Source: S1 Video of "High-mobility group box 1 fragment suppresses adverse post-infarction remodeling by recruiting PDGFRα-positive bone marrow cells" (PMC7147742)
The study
The authors tie off the left coronary artery of rats to cause a myocardial infarction, later inject a fragment of the protein HMGB1 (or PBS as control) into the blood, and test what this does to the heart and to cells from the bone marrow.

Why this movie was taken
To watch bone marrow-derived cells in the living heart. Irradiated Wistar rats received bone marrow from rats expressing GFP everywhere, then had the coronary artery tied off. Under isoflurane and ventilation, the peri-infarction area of the beating heart was held by a suction stabilizer and imaged by two-photon microscopy (25x water objective; 250x stated). Green: GFP, marking donor bone marrow-derived cells. Magenta: isolectin-B4, injected through a venous catheter to label vascular endothelium. The first frame is labelled "Pre (HMGB1)". The caption gives a fixed view, 0-12 h; the frame interval is not stated and no scale bar is visible in the frames supplied. The last supplied frame is almost black, apparently a fade. It is unsure whether a PBS sequence is also included.

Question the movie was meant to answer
What, if anything, happens to the GFP-positive cells in this field over the hours after the injection?

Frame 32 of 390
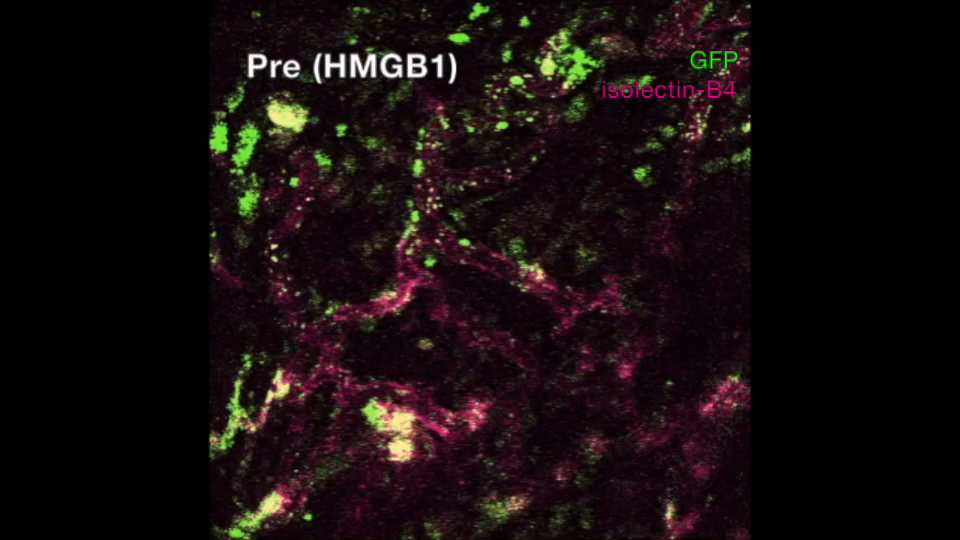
This is the border of a rat infarct, where surviving heart muscle, its microvessels and cells from the bone marrow meet. Isolectin-B4, binding sugars on the endothelial surface, outlines a branching vessel network; the unlabelled spaces between branches probably hold cardiomyocytes and matrix. Dying muscle normally releases alarm signals, including HMGB1, that activate endothelium and draw in neutrophils and monocytes, some of which become macrophages. Marrow may also supply rarer mesenchymal cells. The experiment asks whether an injected HMGB1 fragment brings more marrow-derived cells here, presumably by mobilizing them into blood and helping them home.

Before injection, donor-derived cells already populate the tissue, as expected after irradiation, transplantation and infarction, so any response must be judged against this baseline. Small, compact GFP-positive bodies line the central vessel and its fork, where they could be inside the lumen, attached to the wall or just outside it; one optical view cannot separate these. Larger clumps and elongated GFP-positive profiles lie farther out, consistent with cells settled in the tissue. GFP alone marks donor origin, not cell type. Where both signals coincide, donor cells may touch endothelium or bind lectin themselves, as rodent macrophages can, though autofluorescence could contribute to the brightest masses.

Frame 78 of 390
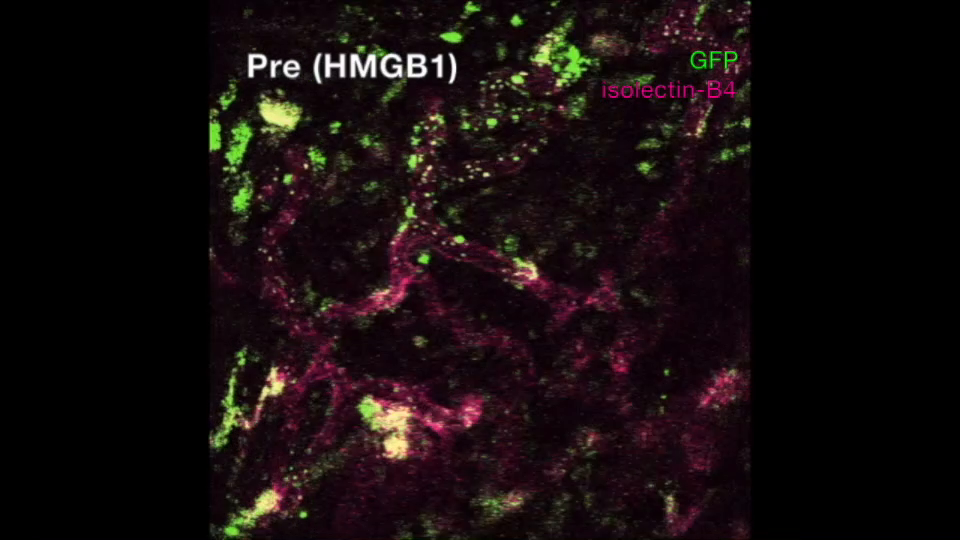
Blood is probably flowing through these border-zone vessels before the HMGB1 fragment is given, which separates two populations that the first view could not. Tiny specks carrying both signals keep changing position inside the central vessel, its right-hand branch and the curved vessel beside it, so they are probably blood-borne: platelets, red cells or small leukocytes, with donor GFP, bound lectin or autofluorescence all possible sources of their signal. Cell-sized GFP-positive bodies pass too, one after another in the capillaries beside the large GFP-rich mass, and one in the curved vessel, so donor cells already circulate here.

The compact GFP-positive cells along one side of the central vessel, and the one in the crotch of its fork, instead keep their places relative to the endothelium, held against the wall or just outside it. The larger clumps and elongated cells also stay put.

The whole field sways rhythmically, once in about nine distinct images, with a faster ripple about every three, as ventilation and heartbeat would produce. A similar rat heart was filmed at 15 frames per second (PMC6207786); at such a rate this stretch lasts about two seconds. No lasting gain or loss is seen, but over so short a time only a rapid one would show.

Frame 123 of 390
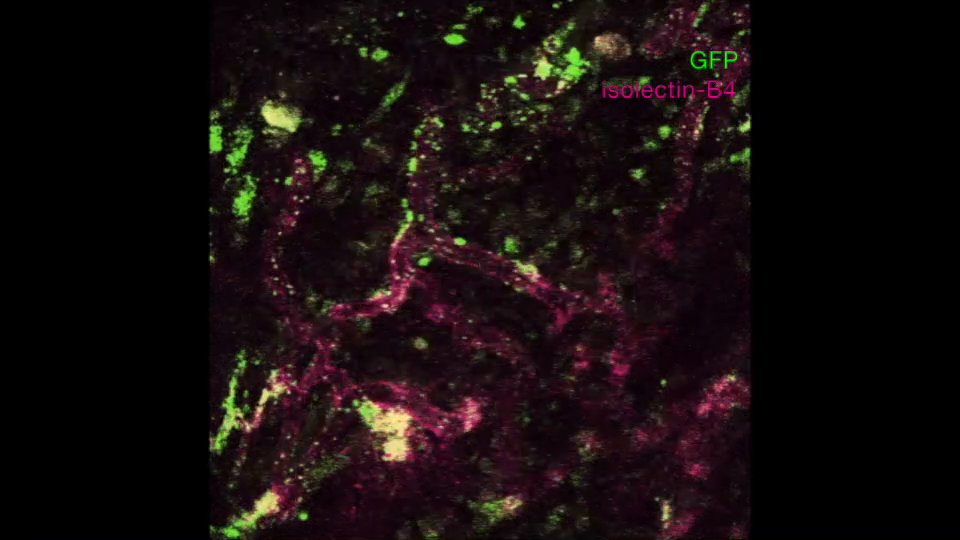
The border-zone circulation keeps delivering blood while the resident donor cells hold their places, and the vessel to the left of the central one now proves to be perfused too. Dual-signal specks change number and spacing along its length, here spread out and there clustered, as blood-borne particles would; their direction and speed cannot be read at this sampling. This matters because blood would carry both the HMGB1 fragment and any mobilized marrow cells into this tissue.

Larger GFP-positive cells pass as well: one stands briefly in the left vessel, and others appear between the walls of the central vessel's right-hand branch and are gone an image later. They are probably donor leukocytes already in circulation at baseline. The compact GFP-positive cells on the central vessel's wall, the cell in its fork, and those flanking the left vessel remain in place meanwhile, which supports attachment or a position just outside the lumen.

The "Pre" label has disappeared, but nothing yet marks the injection, and no donor cells have come to stay or left. GFP-positive cells now visible above the central vessel lay where the lettering was, so they need not be recruits.

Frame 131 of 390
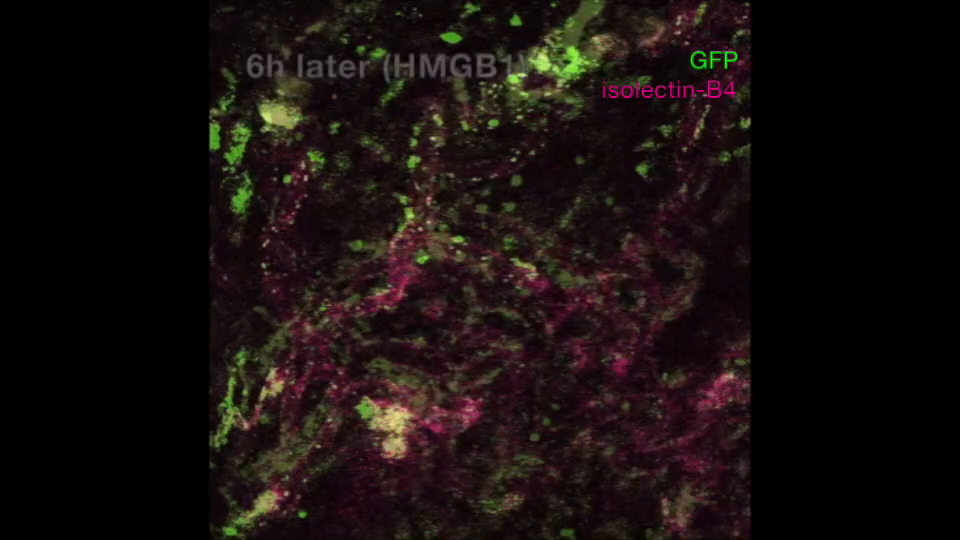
Six hours of infarct healing separate the two states of the heart blended here, as the emerging "6h later (HMGB1)" label shows; the baseline recording is dissolving into the later one. The mixing of vessels and cells over these frames is therefore not migration, and the fading of the central vessel and its right-hand branch is not vessel loss.

In the later state, GFP-bearing material is coming through where the baseline was dark: a broad band above the upper cell cluster, a curved profile to the right, elongated patches below the fork, and scattered compact bodies near the central vessel. These could be donor cells that homed in through activated endothelium, which in other injury models takes hours. They could also be autofluorescent muscle, or tissue at a slightly different depth.

The pre-existing wall-held cells are still visible, but in a blend that cannot show whether they stayed. Recruitment can be judged only once the later recording stands alone.

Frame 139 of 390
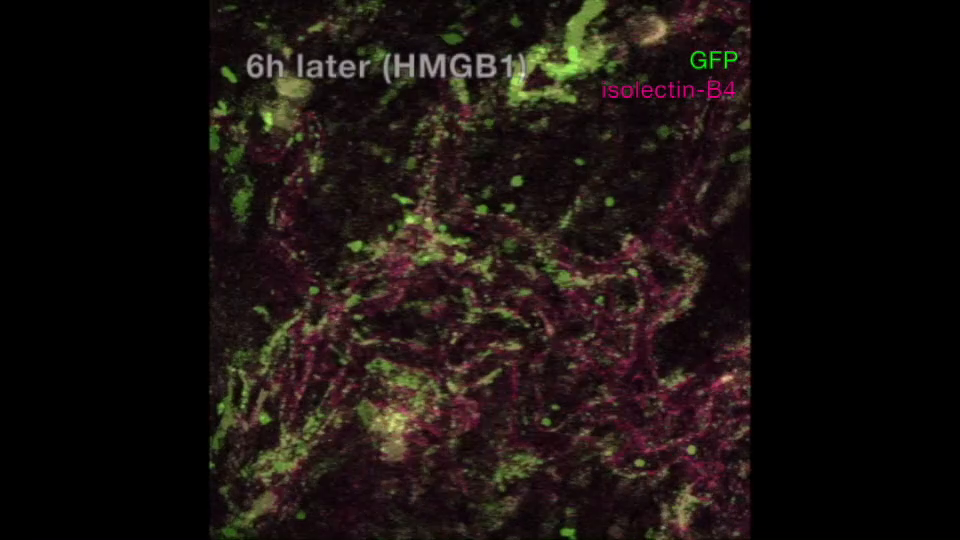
Six hours after the injection, the border zone carries more GFP-bearing material around its microvessels, as the later state increasingly dominates the blend. Elongated GFP-positive profiles thicken around the central fork, along the curved vessel on the right and along the parallel strands at lower left, while separate round cells appear among the lectin-labelled capillaries at lower right. The round cells fit newly arrived leukocytes best; the elongated profiles could be spread macrophages or other donor cells along capillaries, but autofluorescent muscle remains possible.

The gain is not uniform. The compact cells along the central vessel and the elongated cells at far left fade with the baseline, so they may have left, or lie outside the later optical plane. That same uncertainty limits any claim of net recruitment.

The left vessel and central fork remain recognizable, so this is nearly the same field. Specks briefly line up in the central vessel and then rearrange, suggesting that it is still perfused.

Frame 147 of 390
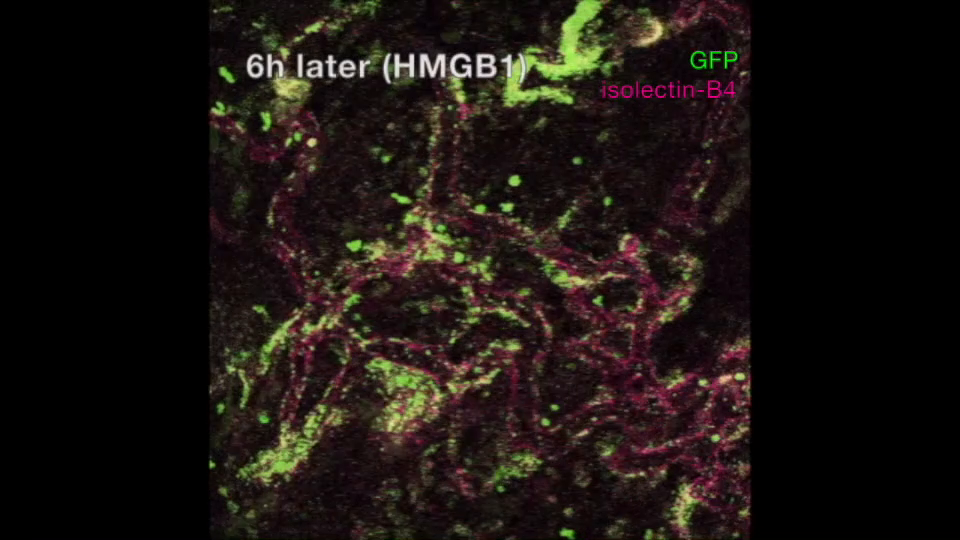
Six hours after injection, the border zone holds two kinds of donor-derived cell: some passing through its capillaries and others held in place. With the baseline almost gone from the blend, one round GFP-positive cell can be followed along a capillary below the central fork. It shifts, pauses at the edge of the large GFP-rich patch, then leaves view. Round cells among the lower-right capillaries also change places between frames. They are probably leukocytes carried by blood or briefly catching on endothelium, so my earlier reading of them as new arrivals was too strong.

Other compact cells stay put, including those scattered beside the fork, consistent with firm adhesion or a position in the tissue. The granular GFP-rich patches below the fork and at lower left also stay; they may be clustered macrophages or other donor cells around vessels, though autofluorescence remains possible.

Isolectin-B4 now traces both walls of the central vessel, confirming that it persists. The elongated cells at far left are nearly gone, so loss or a shifted optical plane still complicates any count.

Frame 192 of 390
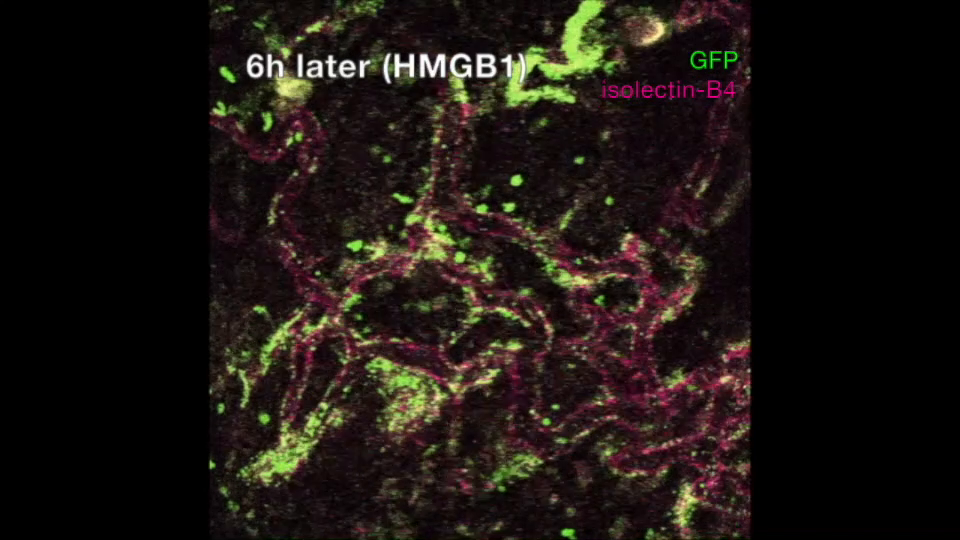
Six hours after injection, blood pushes donor cells through the border-zone capillaries in pulses, while the tissue gains none over this interval. One rod-shaped GFP-positive cell can be followed image by image: it passes left of the large GFP-rich patch, along the capillary above it, into the descending capillary, round its bend and on to the loop at the right. It advances about two cell widths per image on average, but pauses or slips back slightly about every third image, the pace of the faster ripple in the tissue. A round cell ahead of it takes the same route in the same direction, with similar halts.

These are most likely circulating leukocytes driven by each heartbeat; the rod shape fits a cell squeezed by a capillary narrower than itself, though movement during scanning could also stretch it. Some carry both signals, perhaps from bound lectin. In the upper-right vessel, further GFP-positive cells move toward the top of the field.

The round cells near the central fork, the pair beside the lower capillaries and the granular patches stay fixed throughout. With the baseline gone, these clearly belong to the six-hour state, but their stability shows retention, not when they arrived.

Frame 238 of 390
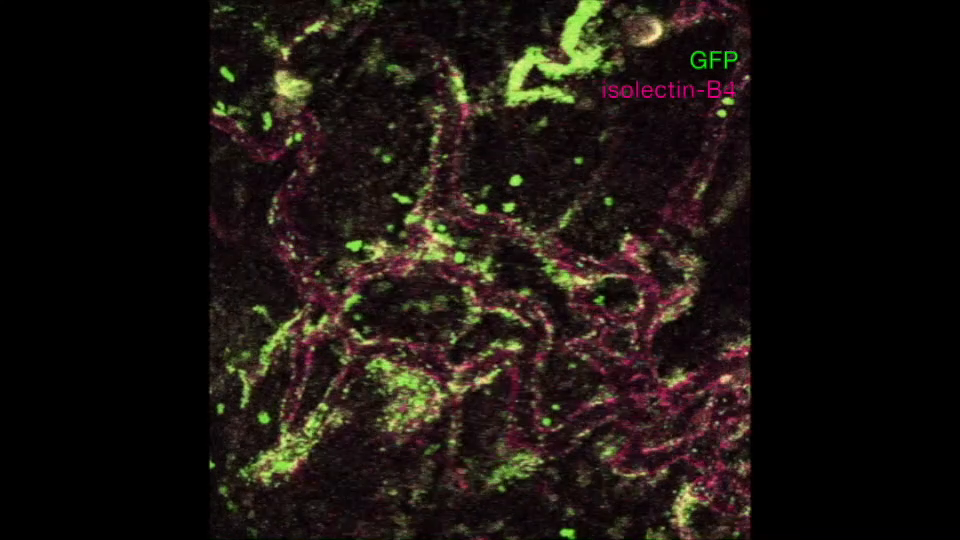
Six hours after injection, the border zone still holds its donor-derived cells while blood carries others past them. The rod-shaped cell beside the central fork, the round cells to its right and the pair by the lower capillaries neither move nor change outline. That separates them from flowing cells but does not show firm arrest: leukocytes crawl through heart tissue at about 7-10 micrometres a minute (PMC7010807), too slowly to show if, as the heartbeat rhythm suggests, this stretch lasts only seconds.

Small specks keep rearranging inside the central vessel and the bend of the left one, so both probably remain perfused. In the upper-right vessel flow has a readable direction: a GFP-positive cell climbs it toward the top of the field midway through, and at the end a pair enters low in the vessel and stands much higher one image later. The pair is therefore carried by blood, probably leukocytes in transit, not newly stuck to the wall.

The fading label uncovers the central vessel's upper curve and faint GFP beside it, which are not new growth or recruits. No lasting gain or loss of donor cells is evident.

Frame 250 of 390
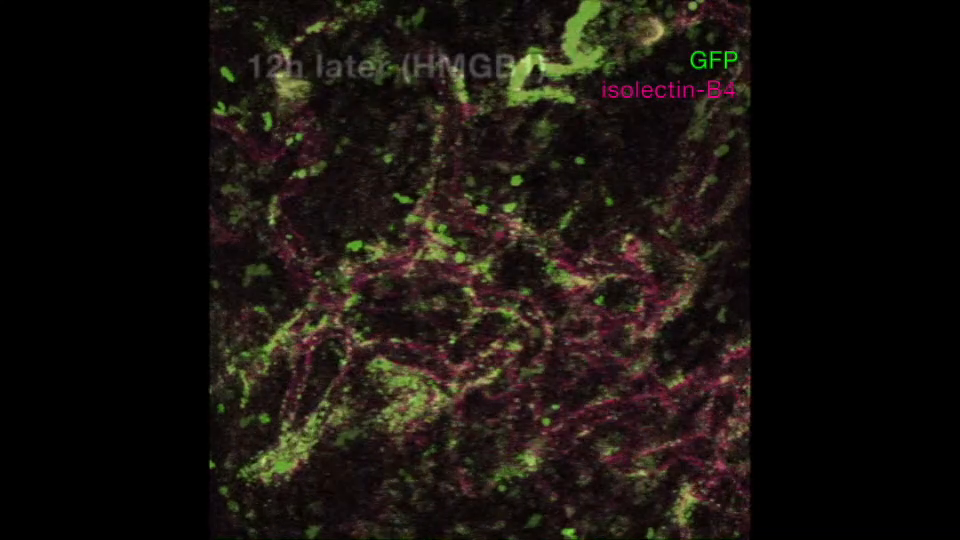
In the last moments of the six-hour recording, blood-borne donor cells are still crossing the border zone. The two round GFP-positive cells in the upper-right vessel inch farther along for one image, then reach the edge of the view and are gone. Their long step before this and short one now fit flow driven in pulses by the heartbeat, as in the capillaries, better than lasting arrest on endothelium. A smaller GFP-positive spot follows up the same vessel in the same direction. A short GFP-positive streak also appears in the central vessel's right-hand branch and is gone by the next view, as a fast cell would be.

The twelve-hour state then begins to blend in. Faint new GFP-bearing profiles emerge around the left vessel, to the right of the central vessel, along the upper-right vessel and across the lower tissue. Continued homing of leukocytes could explain them, as could autofluorescence or a shifted depth. The held cells beside the fork remain visible, but probably from the six-hour layer, so retention cannot yet be judged. Fading capillaries do not mean vessel loss.

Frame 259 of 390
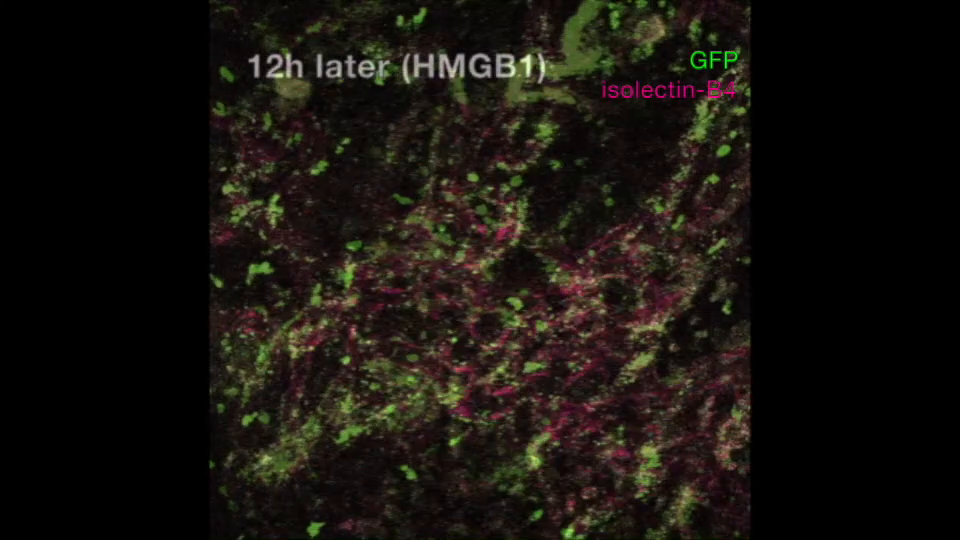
Twelve hours after injection, the border zone seems to hold donor-derived cells in a more dispersed pattern, as the later state overtakes the blend. Compact or irregular GFP-positive cells strengthen around the left vessel, along the upper-right vessel, right of the central fork and through the lower tissue. Many lie between recognizable vessels, which would fit leukocytes that have left the blood and spread through the tissue, but no crossing of endothelium is seen.

The six-hour granular patches and the cells held by the fork fade with their layer, so this is not evidence of departure. The large smooth GFP-bright band near the top fades too; something that size is unlikely to migrate away, suggesting that the optical plane has shifted. Isolectin-B4 now looks broken into short segments, which could reflect depth, motion or altered labelling rather than capillary loss. Net recruitment therefore remains unproven.

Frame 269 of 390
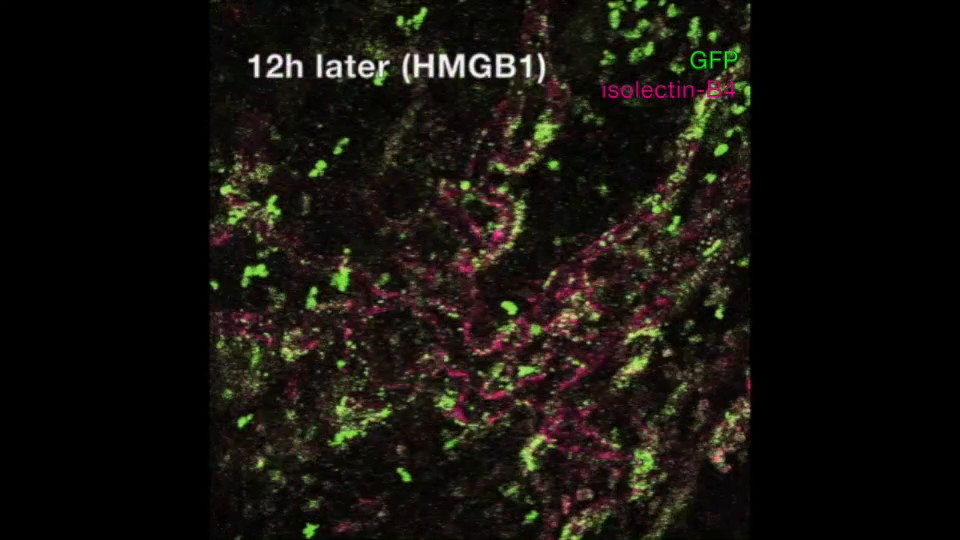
Twelve hours after injection, the border zone holds many donor-derived cells, singly and in small clusters, around a vessel network that persists. As the six-hour layer disappears, isolectin-B4 resolves into a hooked central vessel and small capillary loops below it. The broken look I described earlier therefore came largely from the blend rather than capillary damage.

About a dozen compact GFP-positive cells crowd the upper right, where little endothelium is labelled. Others flank the left vessel, follow the upper-right vessel, or, like the bean-shaped cell below the hook, sit beside a capillary. All keep their places as they sharpen, so they are probably adherent or settled in tissue, most likely monocytes, macrophages or neutrophils. Finer specks along the capillaries rearrange between views, suggesting continued perfusion.

Granular GFP also remains at lower left, so only its diffuse part faded with the six-hour layer. The pattern fits continued homing, but no arrival was seen, and a depth shift could still expose different cells.

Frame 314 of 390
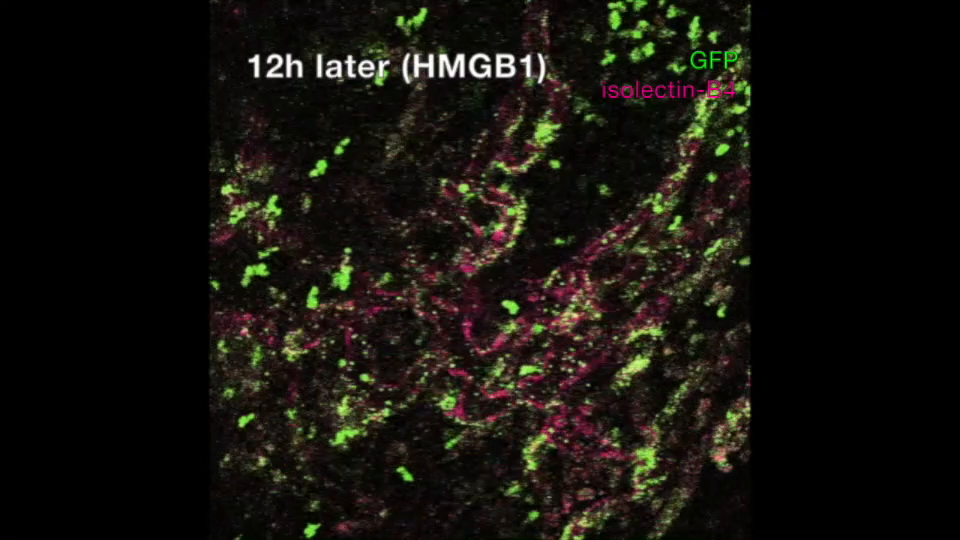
Twelve hours after injection, the border zone holds its donor-derived cells, and in at least two capillary segments blood rocks donor cells to and fro without carrying them away. A round GFP-positive cell at the top of the hooked vessel's loop lifts by about its own width and drops back about every fourth image, in step with the tissue's beat but farther than its neighbours move. In the branch of the upper-right vessel, a pair of small GFP-positive bodies slides between the walls and back over roughly three such cell widths at the same rhythm. These are probably leukocytes in segments with pulsing but little onward flow, perhaps because the way ahead is narrow or plugged; a cell lying at another depth could mimic the smaller movement.

The crowd at upper right, the bean-shaped cell below the hook, the pairs near the left vessel and the oval cell beside the upper-right vessel keep their places and nearly their outlines. They may be arrested on endothelium or lodged in matrix, but about six beats are too few to reveal crawling. Specks rearranging elsewhere suggest continued perfusion.

Any net gain since baseline therefore happened between recordings, and its route remains unseen.

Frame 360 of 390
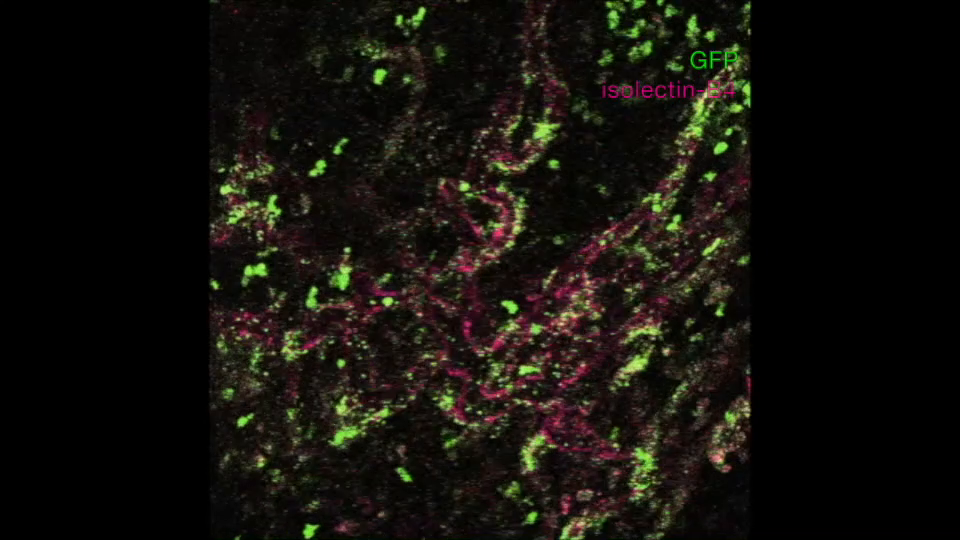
The border zone ends its twelve-hour recording much as it began, with a settled donor-cell population and a few donor cells that move with the blood. The crowd at upper right, the bean-shaped cell, the pairs near the left vessel and the oval cell by the upper-right vessel hold their positions.

The round cell on the hooked vessel still rocks with each beat, and some strokes now reach two to three times its own width before it drops back to the same place. It is therefore confined but not firmly stuck, probably a leukocyte loose in a capillary where blood surges without clearing it. The pair in the branch of the upper-right vessel keeps sliding to and fro in the same way.

Other donor cells change place more freely: a compact GFP-positive cell appears left of the hook late on, shifts by the next image, and then a similar one shows in a lectin-labelled capillary farther left. These may be different leukocytes or one carried back and forth.

The curved vessel and GFP-positive cells near the top were beneath the label, so they are not recruits. Retention is visible; recruitment remains an inference from the separate recordings.

